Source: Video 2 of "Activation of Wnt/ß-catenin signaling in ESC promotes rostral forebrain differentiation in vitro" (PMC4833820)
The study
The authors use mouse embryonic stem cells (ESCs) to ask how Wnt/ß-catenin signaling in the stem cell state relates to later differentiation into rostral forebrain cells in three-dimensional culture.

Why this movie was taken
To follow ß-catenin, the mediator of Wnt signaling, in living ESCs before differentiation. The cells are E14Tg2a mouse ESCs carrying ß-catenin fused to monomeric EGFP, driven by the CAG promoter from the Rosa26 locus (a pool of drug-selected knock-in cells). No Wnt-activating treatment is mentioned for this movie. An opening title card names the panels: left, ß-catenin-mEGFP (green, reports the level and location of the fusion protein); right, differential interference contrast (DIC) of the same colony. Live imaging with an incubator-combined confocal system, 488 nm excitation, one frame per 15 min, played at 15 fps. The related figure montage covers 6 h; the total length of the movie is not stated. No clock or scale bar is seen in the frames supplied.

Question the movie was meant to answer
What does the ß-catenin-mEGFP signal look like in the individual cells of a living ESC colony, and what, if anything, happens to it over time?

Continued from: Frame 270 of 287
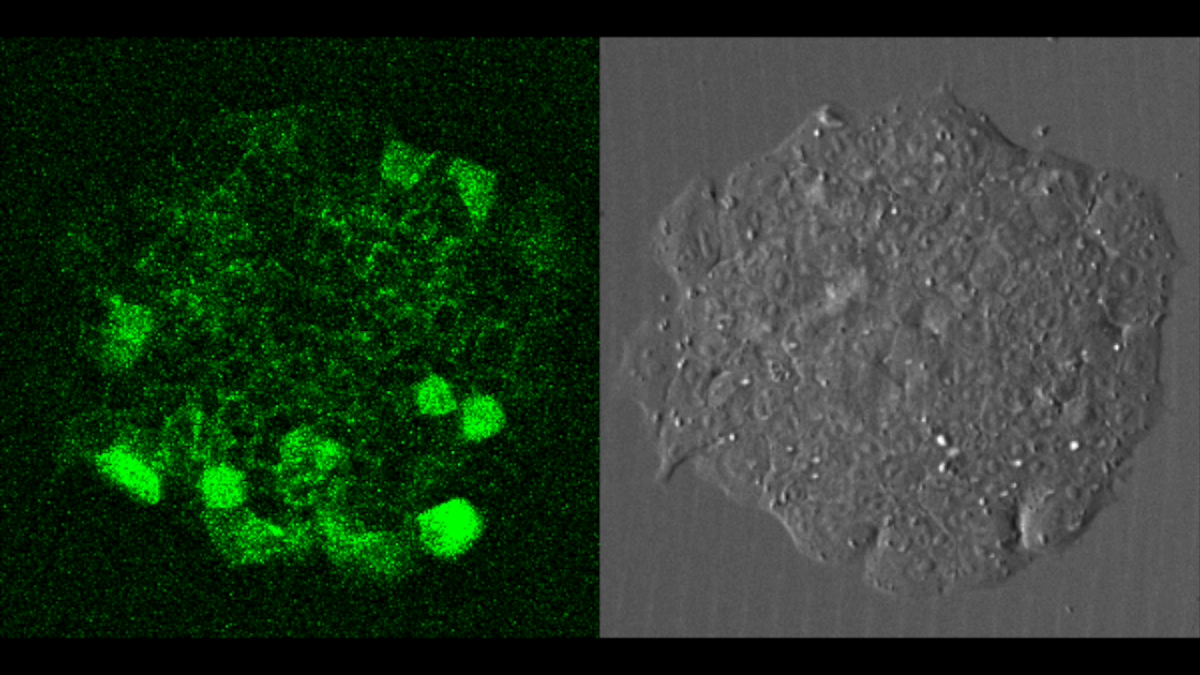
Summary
In mouse ESCs, ß-catenin links E-cadherin to actin at junctions, while a free pool is degraded by the destruction complex unless Wnt signaling stabilizes it. Title cards fill the opening, and the colony appears at frame 119. The first time point is held until about frame 180 and the last from about frame 228. Between them each time point fills two frames, giving 25 time points, or about 6 h at 15 min each, the same span as the related figure.

At the start, a minority of cells, mostly near the margin, are saturated with ß-catenin-mEGFP, while most of the colony is dim. Over the first 2.25 h the colony spreads by about a third, the dim interior fades and the bright clusters begin to separate. By about 4.25 h (frame 213) some strong expressors have fallen to moderate signal while close neighbours stay bright. In the last 1.75 h the upper pair and the spread lower cells dim further, one bright cell probably divides, and a dim cell beside the right-hand bright cell more than doubles its signal. The interior keeps a faint network, probably junctional.

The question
SS-catenin-mEGFP is strongly uneven between touching cells, and its signal changes within individual cells over a few hours, mostly downward but upward in at least one. In bright cells it fills the body; in dim cells it mainly outlines them. Frame 179 shows the uneven baseline, frame 213 the selective fading, and frame 270 the dimmed upper pair and the newly bright right-hand cell.

The movie answers the question partly. Heterogeneity is clear. Fluctuation is suggested by unequal losses (from about a twentieth to two fifths in the last 1.75 h) and by the one riser, which uniform bleaching cannot produce. However, the central interior also loses about half its signal over 6 h, so bleaching or thinning may underlie part of the fading, and early saturation hides how much the brightest cells lost. Focus shifts matter too: in the companion z-scan of an ESC colony, ß-catenin is an irregular mesh in the first planes but a clean outline of nearly every cell a few micrometres further in. Nuclear signal is not resolved here, no repeated oscillation is seen, and Wnt activity is not measured.

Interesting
First, the brightest cells lie mostly at or near the colony margin throughout. Edge cells may stabilize more ß-catenin through fewer contacts or different tension, or this may be chance placement of high-expressing clones. The companion z-scan favours chance, because there the cells with most diffuse ß-catenin form patches inside the colony and many edge cells show little. Low confidence. Test by mapping signal against distance from the edge in many colonies, with a constitutive Rosa26 CAG-mCherry control.

Second, signal and shape seem linked: the brightest final cell bulges in DIC, the brightening cell becomes compact, and spreading cells fade. Thickness probably contributes, but rounding and reduced adhesion could also enlarge the free pool. Moderate confidence in the link, low in its cause. Test with z-stacks and a volume marker, then by altering contractility.

Third, one bright left-hand cell rounds, becomes two bodies within 15 min and then a dimmer patch, with most of its fall after the split: probably division followed by spreading, though ß-catenin loss linked to the cell cycle is possible. Moderate confidence in the division, low in the cause of the dimming. Test with a histone marker, a FUCCI reporter and lineage tracking, comparing sisters with and without GSK3 inhibition.

